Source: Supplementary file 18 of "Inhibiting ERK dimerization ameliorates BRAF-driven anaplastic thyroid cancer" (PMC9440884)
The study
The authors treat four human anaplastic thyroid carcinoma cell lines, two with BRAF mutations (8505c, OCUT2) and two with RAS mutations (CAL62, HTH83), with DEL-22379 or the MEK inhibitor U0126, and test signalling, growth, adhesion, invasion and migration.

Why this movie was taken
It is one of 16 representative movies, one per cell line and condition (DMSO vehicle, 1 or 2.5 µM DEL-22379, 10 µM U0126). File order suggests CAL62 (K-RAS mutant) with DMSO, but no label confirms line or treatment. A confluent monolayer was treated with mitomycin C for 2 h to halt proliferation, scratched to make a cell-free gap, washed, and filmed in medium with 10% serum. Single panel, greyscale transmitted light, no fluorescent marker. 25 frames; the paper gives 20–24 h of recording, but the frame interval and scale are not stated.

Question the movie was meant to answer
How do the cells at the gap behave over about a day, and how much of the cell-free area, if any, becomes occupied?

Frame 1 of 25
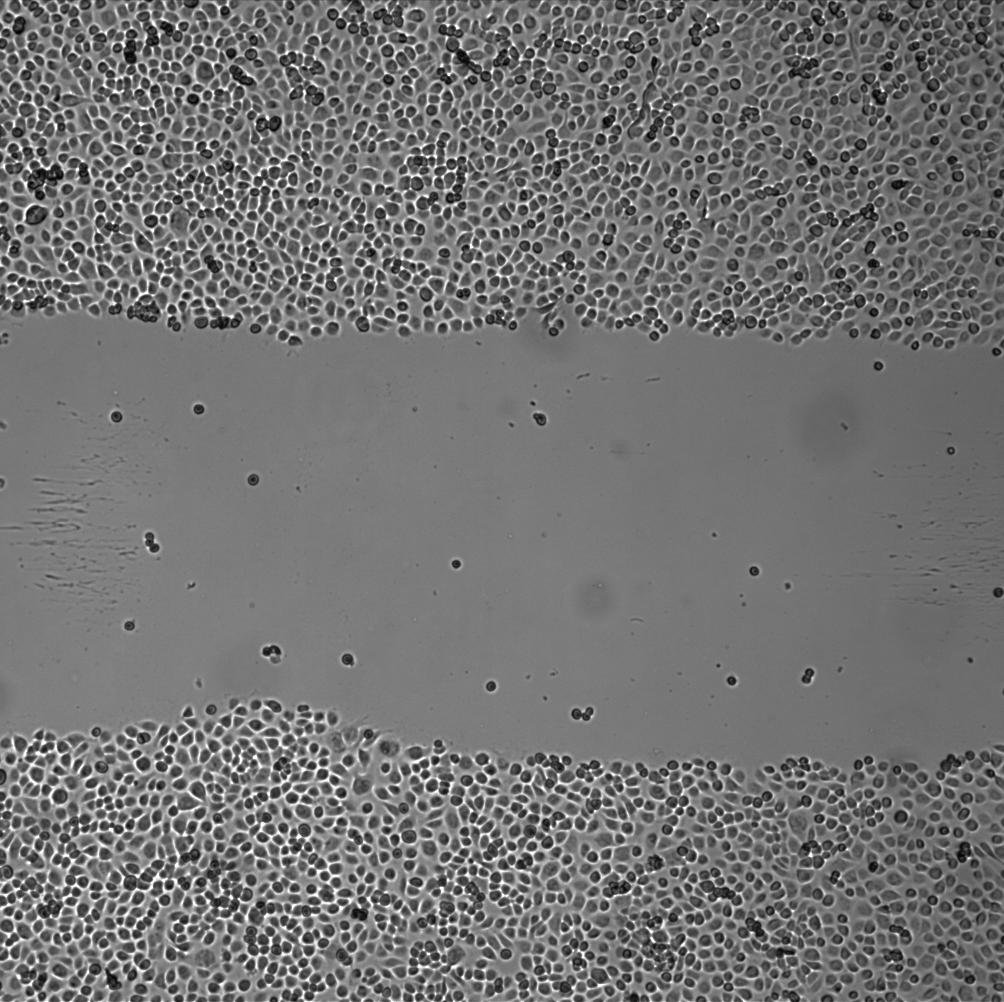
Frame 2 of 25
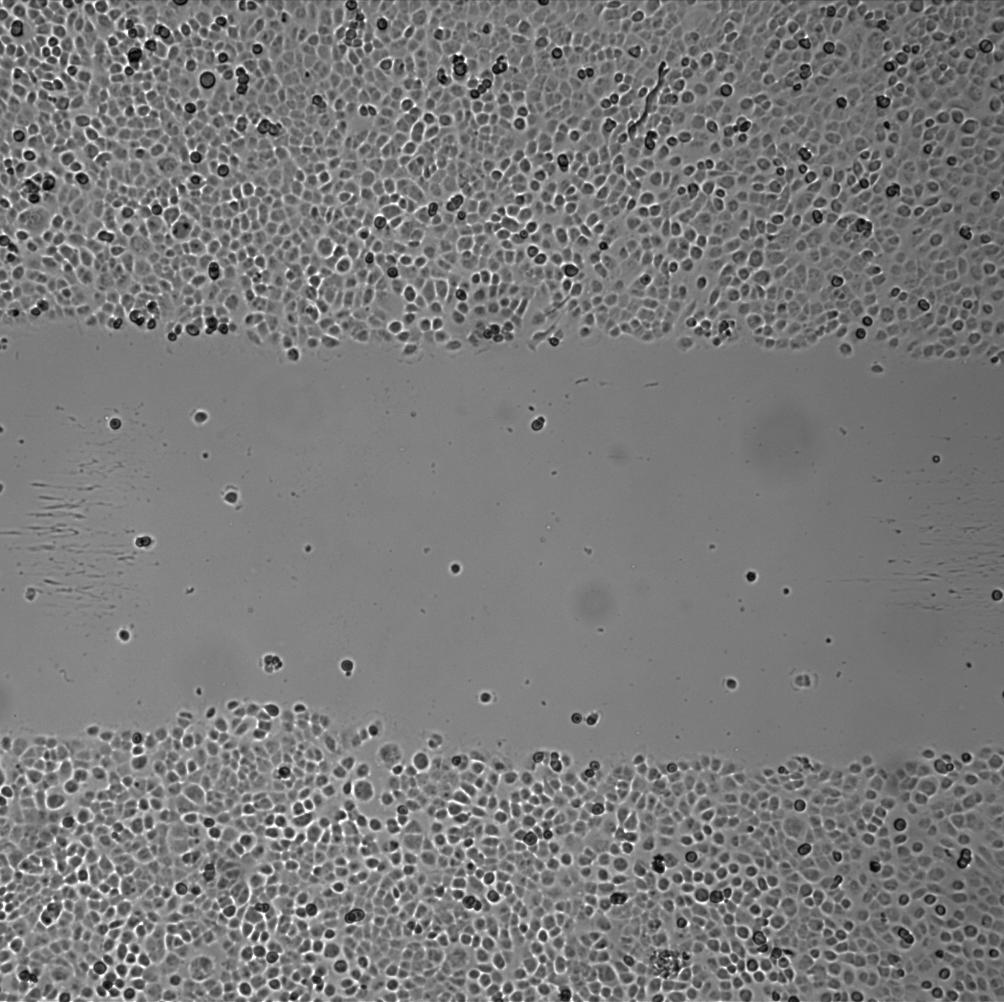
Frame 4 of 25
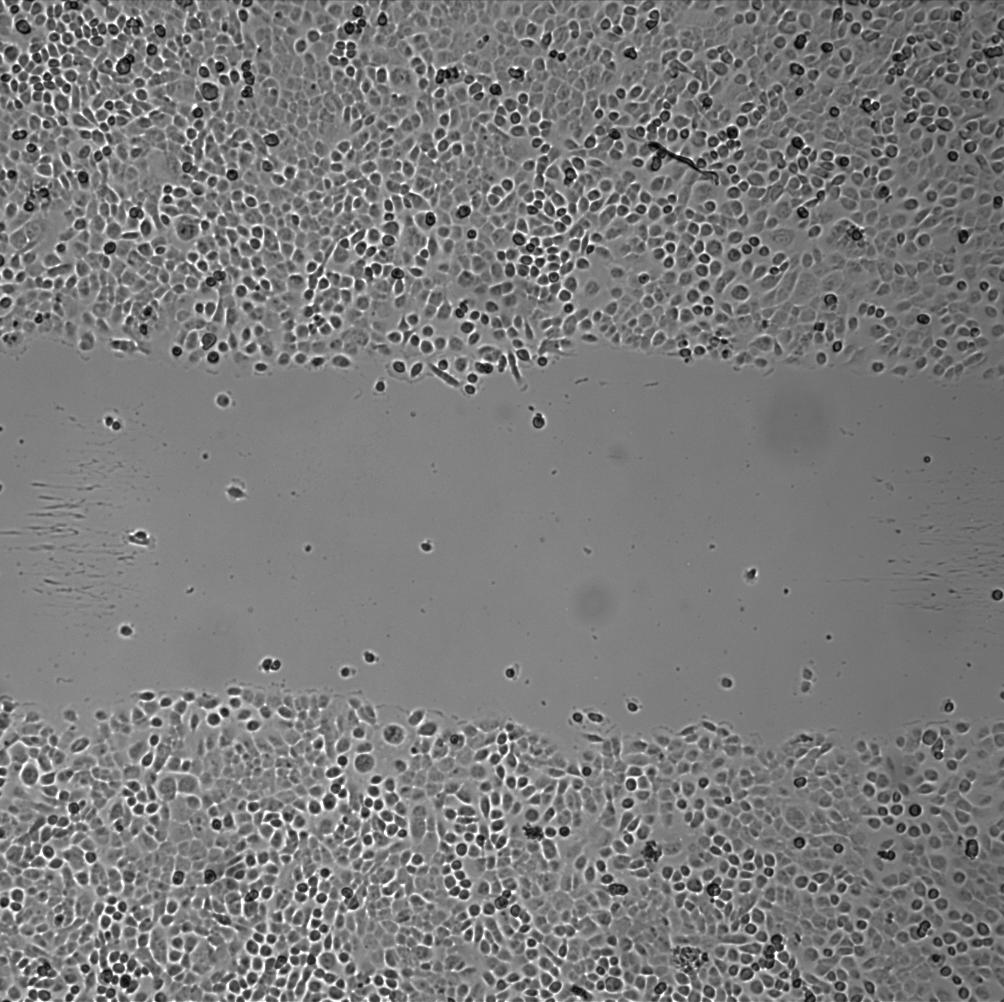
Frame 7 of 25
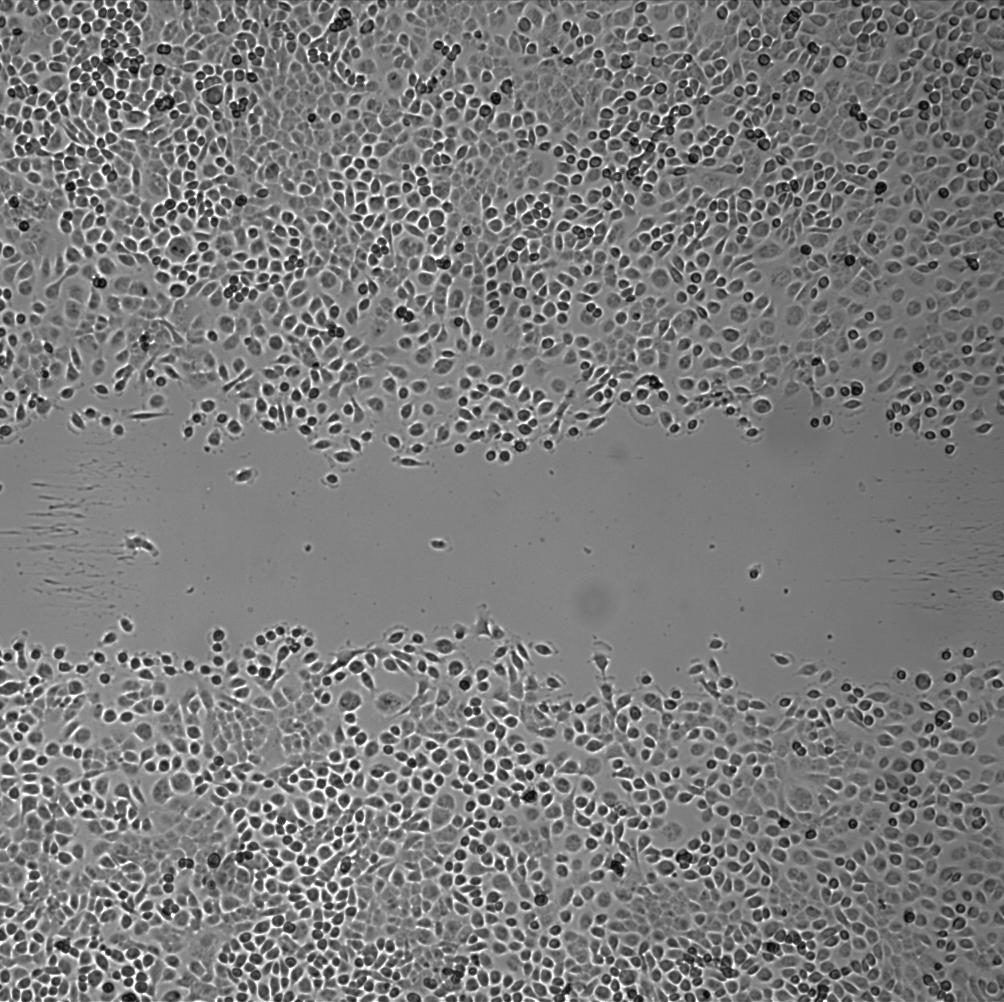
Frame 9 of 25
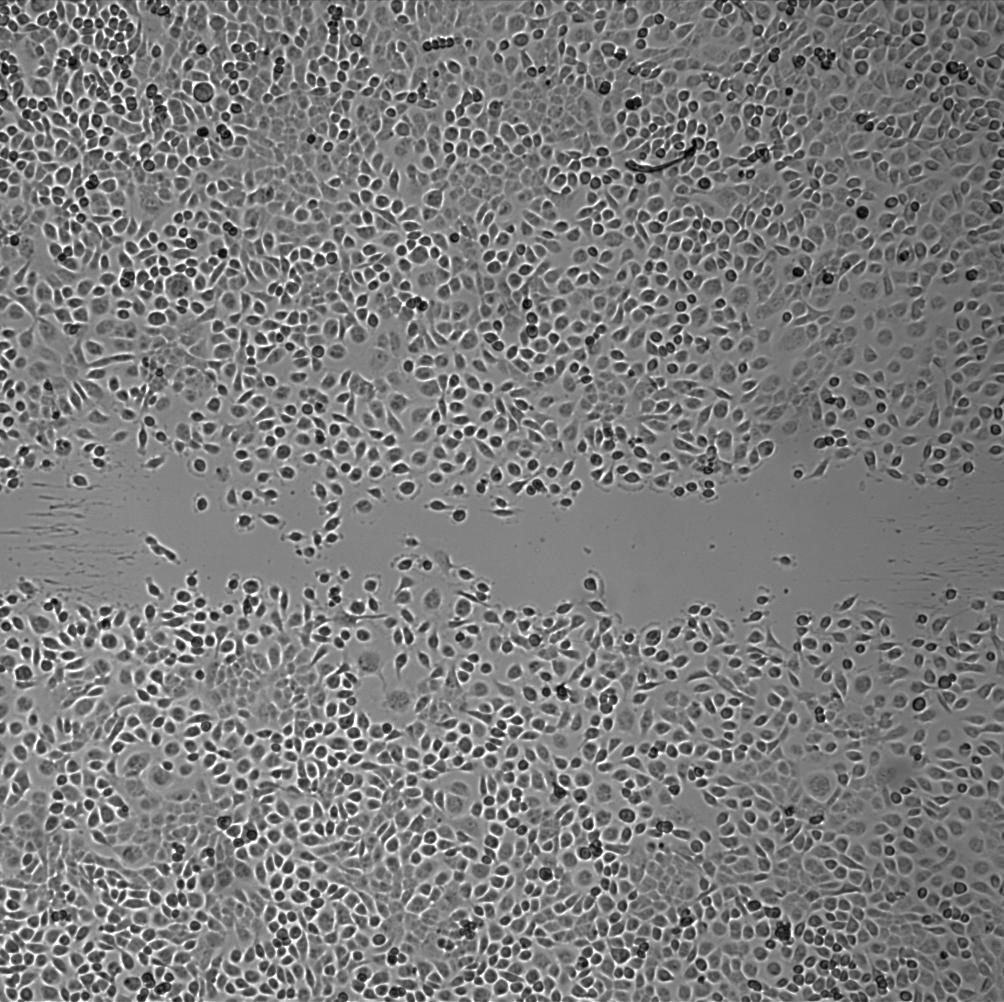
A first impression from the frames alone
Movement toward the wound seems to start, and especially stop, later with distance from the margin. Frames: a large cell a few cell rows behind the upper margin hardly moves in frames 1-6 while the margin already advances. It then moves steadily and has mostly slowed by about frames 13-17. The strand, deeper in, mainly advances from about frames 9 to 17. A second large rounded cell, deeper again, still shifts toward the old wound up to about frames 23-24. A chain of dark bodies that enters at the far edge around frame 16 still creeps inward at frame 25. Known: in other epithelial sheets, mobilisation and ERK activity can spread backward from a free edge. Inference: unloading, and later crowding, may travel rearward as a delayed signal, so the deep sheet would not yet sense that the gap has closed. This could explain the convergence after closure and is relevant to a study of ERK inhibition. Only a few tracers at different lateral positions support it, and some may be debris.

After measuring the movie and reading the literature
Cells far from a wound start moving later
In this scratch assay, and in three sibling movies, cells beside the gap set off first and those further back joined later; in this movie three followed objects also stopped in order of depth after closure, but the siblings do not clearly repeat that, and both behaviours are already described in another tumour line.

When a sheet is scratched, cells at the edge can move at once, but cells behind them move only when room, pull or a signal reaches them. The first reader thought both the start and the stop of motion travel backward. The start does. The stop does in a few tracers of this movie, but its siblings do not clearly repeat it.

What could not be tested comes first: there is no ERK or force readout and no labels, and in steps 7-16 cells exchange neighbours between frames, so match scores approach the null. A signal is therefore untested.

Time to 10% of displacement rises with depth by about one frame per 100 px in both sheets of the main movie, and the slope is positive in 8 of 8 sheets across four presumed CAL62 movies, resolved in 7. Early speed also falls with depth, though in the main upper sheet that slope is not resolved. The deep strand is almost still at frames 4-5 and goes from y=169 to 249 between frames 9 and 15. In a movie whose gap never closes there is no delayed onset. The reader's still near-margin cell was not tracked; its band was already moving.

The gap is almost closed by frame 11. The near large cell stops at about frame 14, the strand at about 15-17 and the deeper large cell at about 24: three objects, three positions. Late speed rises with depth in the main movie, resolved in two of four tests; in movies 19 and 20 it is resolved in one of eight, and in movie 21 all depths slow together. That stopping is the stronger part is not supported.

A passive sheet, first free and then pinned, yields delays of similar size, so a delay does not show a signal. Some values exceed that model: the strand's speed, the lower sheet's t90 and movie 21's t10. Active motility probably adds. A crowding front is disfavoured: the seam regains coherence last, although two of three movies show a mild excess of cells there. In the one movie presumed MEK-inhibited, recruitment still occurs, later.

The source paper reports only wound area at 0 and 20 h. The pattern is in print: Zaritsky and colleagues described DA3 cells under HGF/SF joining layer by layer, then front cells halting while distant cells slowed. Backward waves are known in MDCK, including with mitomycin. Only the cell line and blocked division are new. The decisive test is finer sampling in a wider field, with labelled MEK inhibition and an ERK reporter.

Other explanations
1. ERK/Met-type chemical relay travelling rearward (about 18% as main cause): known in other sheets; no reporter here. In movie 21 (presumed U0126, n=1) the deepest upper bands are near zero in steps 2-10 and move from steps 11-13; t10 slopes are 5.4 and 2.0 frames/100 px. This fits slower recruitment without MEK activity or simply slower closure; recruitment is not abolished.
2. Rearward crowding/jamming arrest (about 7%). For: a mild seam excess of cell counts in two movies (main 350-370 in f13-17 against about 293-355 elsewhere; movie 20 390 in f13 against 313-372). Against: no excess in movie 19, and image coherence returns LAST at the seam (main steps 17-19: 3.5-5.7 at the seam, about 10-12 deep in the upper sheet), so the seam was still rearranging. Low coherence might also reflect mixing of the two sheets, and blob counts may saturate.
3. Stage drift or field-edge artefact (about 3%): the sheets move in opposite directions, and the scratch area is static to about 0.6 px from frame 2 to 9. After closure no fixed mark remains.
4. Loose debris (about 2% for the whole effect): possible for the strand, not for the large cells.

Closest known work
Nearest: PMC3435317 (opened), Zaritsky 2012, DA3 mammary tumour scratch assay with velocity against distance and time through closure. With HGF/SF, distant cells 'gradually join the rapid motion by accelerating layer by layer', and after closure 'front cells halt, while distant cells gradually decelerate'; without HGF all depths decelerate together. Same: both halves of the finding. Different: cell line, no added HGF here, mitomycin here. Left as new: only the cell line and the blocked division.
PMC4109844 (opened): backward waves of acceleration, stretching and directionality in DA3 and MDCK; analysis after the coordination section stops at first contact.
PMC5990758 (opened): mitomycin-treated MDCK, backward velocity waves, mechanical model; free expansion, no closure.
PMC9276766 (opened): colliding monolayers; motion near the boundary reverses after contact, pressure-gradient flow.
Abstracts only: PMC7235313 (polarisation wave from edge into bulk), PMC8548211 and PMC12377714 (ERK activation waves).

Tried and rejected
Plain band PIV with 64-px windows: noisy mid-movie because cells rearrange between frames. Gaussian fits to pooled maps: outliers in frames 7-16. Viterbi-smoothed pooled maps were adopted; with unrelated frame pairs they still give smooth but meaningless speeds, so low-score steps were discounted. First run of the mechanical model crashed and was rewritten. Automatic strand tracking failed in frames 2-3, 7-8 and 25, and the strand folds and shifts sideways. Part of the printed output for movies 20, 21 and 25 was cut off; movies 21 and 25 were reprinted in a check.

